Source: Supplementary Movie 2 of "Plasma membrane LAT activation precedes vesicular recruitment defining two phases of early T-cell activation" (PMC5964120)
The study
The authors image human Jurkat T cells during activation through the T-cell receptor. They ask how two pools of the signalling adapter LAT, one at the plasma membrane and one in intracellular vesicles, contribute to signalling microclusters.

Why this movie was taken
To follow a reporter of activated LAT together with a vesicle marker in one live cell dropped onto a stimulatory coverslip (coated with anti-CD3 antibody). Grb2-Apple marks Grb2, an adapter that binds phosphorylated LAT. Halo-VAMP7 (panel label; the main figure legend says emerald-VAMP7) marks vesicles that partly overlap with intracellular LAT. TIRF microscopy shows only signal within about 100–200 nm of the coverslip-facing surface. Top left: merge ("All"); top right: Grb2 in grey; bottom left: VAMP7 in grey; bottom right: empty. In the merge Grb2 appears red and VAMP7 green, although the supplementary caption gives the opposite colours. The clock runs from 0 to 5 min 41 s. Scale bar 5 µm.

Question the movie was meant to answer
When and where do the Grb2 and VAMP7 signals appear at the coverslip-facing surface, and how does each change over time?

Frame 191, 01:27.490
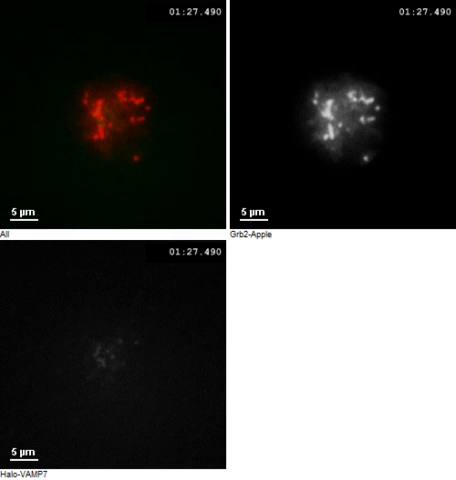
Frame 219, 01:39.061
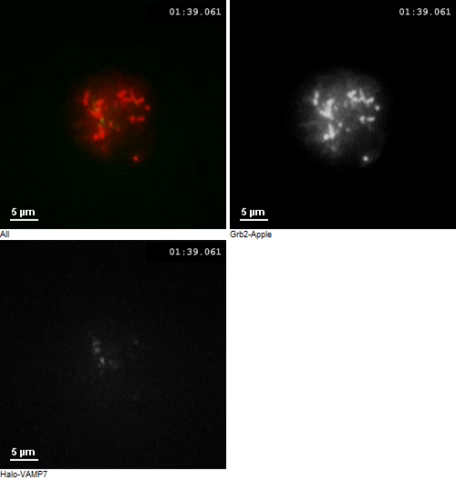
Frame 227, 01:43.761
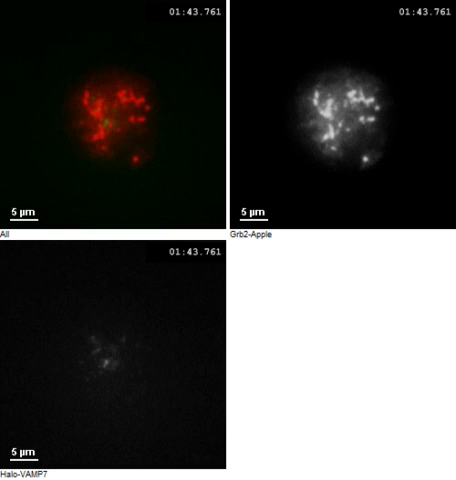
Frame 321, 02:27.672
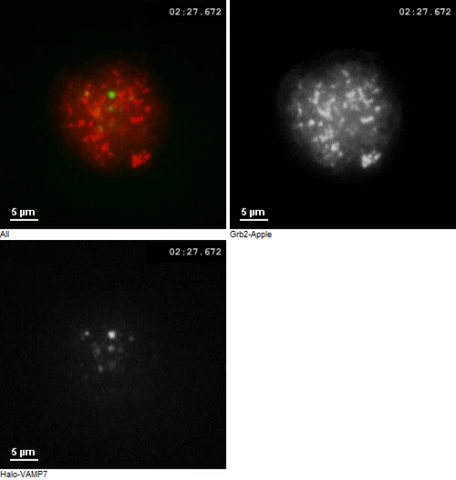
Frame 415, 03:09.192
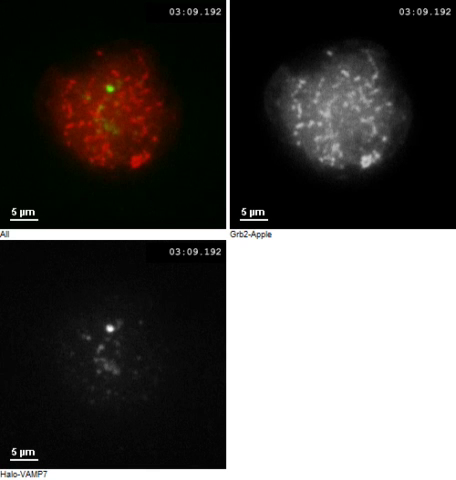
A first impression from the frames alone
Grb2 clusters decline where VAMP7 vesicles settle and persist where they do not, the opposite of a simple delivery model. Seen: sustained VAMP7 first collects around the main Grb2 chain (from about 62 s). From about 104 to 189 s that chain fragments and loses contrast. The lobed patch grew from a spot visible by about 28 s, so it is not much younger, yet it brightens and persists without lasting VAMP7. Most outer clusters also lack VAMP7. Established: vesicles at a signalling site can deliver or retrieve membrane proteins, and LAT is internalised after activation. Inference: VAMP7 compartments at older clusters may take part in retrieval or disassembly, or may arrive because a cluster is ageing. Central position is a strong confounder, since vesicles and fading clusters are both central.

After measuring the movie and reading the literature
Cluster fading follows age, no proven vesicle effect
In one activated T cell the older signalling clusters fade where VAMP7 vesicles gather, but once a cluster's age, position and brightness are accounted for, vesicle contact no longer predicts fading; whether vesicles have a small effect, and what causes the fading, were not tested.

The tests this claim needs most, early removal of VAMP7 and a surface LAT pulse across many cells, cannot be run on these movies. What follows is one cell, with limited support from three other movies.

The reader saw the first Grb2 chain break up where VAMP7 collects while a lobed patch without lasting VAMP7 survives, and suggested retrieval, or vesicles arriving at ageing clusters. The pattern is real. VAMP7 becomes sustained at the chain at 63-77 s; chain Grb2 falls about threefold by 189 s while the patch rises more than tenfold.

The age comparison was too generous. The patch's first speck appears at about 25 s, but half-maximum comes at 86 s, against 1 and 33 s for the chain. The patch also lives longer, about 208 s against 113-148 s in four other regions, for reasons not established.

Some measurements favour the reader. Loss steepens after VAMP7 arrival in two of three regions where it can be compared, and the two regions without early VAMP7 lose least in their first minute after peak. In Movie 1 an upper LAT patch fades as VAMP7 appears.

The controlled tests do not support a vesicle effect. Among first-wave sites, older clusters lost more Grb2 at all four start times (n = 15-32, overlapping), and with age, edge distance and brightness adjusted VAMP7 predicted nothing at any of them. Among 120 tracked clusters, mostly later ones, contact was also unrelated to loss; the test could detect about 40% extra loss, not 20%. An early hint of loss after arrival fell within the null once 36 unique, position-matched arrivals were used, only two of them early. The upper chain was fading before VAMP7 came, as was Movie 1's main LAT band. In later Movies 21 and 24, VAMP7 goes with better Grb2 retention beyond a rotation null, but colour mixing cannot be excluded.

The paper already reports first-wave fading that precedes VAMP7 contact, shows LAT partners rising with VAMP7 in single clusters, and leaves endocytic trafficking open. Its electron microscopy finds vesicles even under a VAMP7-negative cluster, so VAMP7 contact is not all vesicle contact. Later work ties Grb2 decay to c-Cbl.

Seen: fading, vesicle arrival, their overlap, and age predicting loss. Inferred: age and position explain the overlap. Untested: the cause of fading, and any small vesicle effect. Compared with print, only the age-adjusted null is added.

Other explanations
1. VAMP7 compartments retrieve or disassemble clusters: about 12%.
FOR: coincidence in space; the slope changes in 2 of 3 regions and the 5-region ordering above; a first arrival test, 93 matched observations, -0.11 log (CI -0.18 to -0.04).
AGAINST: those observations repeat arrivals and ignore position. With 36 unique position-matched arrivals, -0.04 (CI -0.14 to 0.06); 21% of rotated maps gave as much loss. By time: 62-150 s -0.22 (n = 2), 150-220 s -0.14 (n = 12), later +0.03 (n = 22), so an early effect is not excluded. Age-adjusted first-wave test null.

2. VAMP7 delivery sustains clusters, the paper's reading: about 13% as a material effect on fading.
FOR: Fig. 7d,e and Supplementary Fig. 5, one cluster each. Movies 21 and 24: mean partial rho 0.40 and 0.27, outside rotation nulls (-0.07 to 0.07; -0.09 to 0.10).
AGAINST: in those movies green signal at red peaks is 33 and 43 against about 0 rotated; true overlap and colour mixing cannot be separated. No significant sustaining effect in Movie 2.

3. The lobed patch is a separate later contact with its own long life: compatible with the main explanation, about 60% for that patch.
FOR: isolated, grows as the cell edge spreads. AGAINST: no independent contact marker.

4. Bleaching or scaling: under 5%. AGAINST: opposite trends in one frame.

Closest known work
Nearest: PMC5964120 (source, opened). Same cell; first-wave fading before VAMP7 and a possible endocytic role are stated. Left as new here: only the age-adjusted comparison, which is a null in one cell.

PMC6336795 (opened in passages): in activated Jurkat clusters Grb2 peaks with c-Cbl, then both decay; read there as disassembly. Same decay; no VAMP7 in the passages seen.

PMC7034843 (opened in passages): microcluster LAT and SLP-76 are internalised in a c-Cbl/ubiquitin-dependent way; LAT ubiquitination changes recycling, not internalisation rate.

PMC7916135 (opened in passages): assigns VAMP7 to forward and syntaxin-16/Rab6 to retrograde LAT transport, over longer times.

Not opened: PMC4378308.

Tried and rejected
- First tracking run counted the clock and panel edge as clusters; masked and redone.
- First arrival-aligned result (-0.11) dropped after removing repeats and matching position.
- VAMP7 level against Grb2 change over the next 15 s: -0.004 per e-fold, rotation null -0.015 to 0.014.
- Peak-based windows in a check, including 150-195 s (0.57, n = 12, v 0.73, n = 14), adjusted only for edge and brightness: partial rho -0.13 to 0.08, none significant.
- Unadjusted tracked bins leaned to more loss with contact at 70-120 s (0.59, n = 8, v 0.66, n = 3) and 120-180 s (0.57, n = 21, v 0.64, n = 7), and not after 180 s (0.56 v 0.53).
- Dropped from the first report: that vesicle-poor clusters fade 'at much the same rate' and that loss 'does not accelerate on arrival'. The first rests on 1 cluster; the second holds in 1 of 3 regions.
- Movie 24 (nocodazole) Grb2 decays much less than Movie 21 (99th-percentile contrast 33 to 31 v 56 to 17). This could fit vesicle- or microtubule-dependent loss, but it is one cell each with unknown bleaching and colour overlap.
- The figure legend gives 2 um scale bars, the movie 5 um; micrometre values follow the movie.

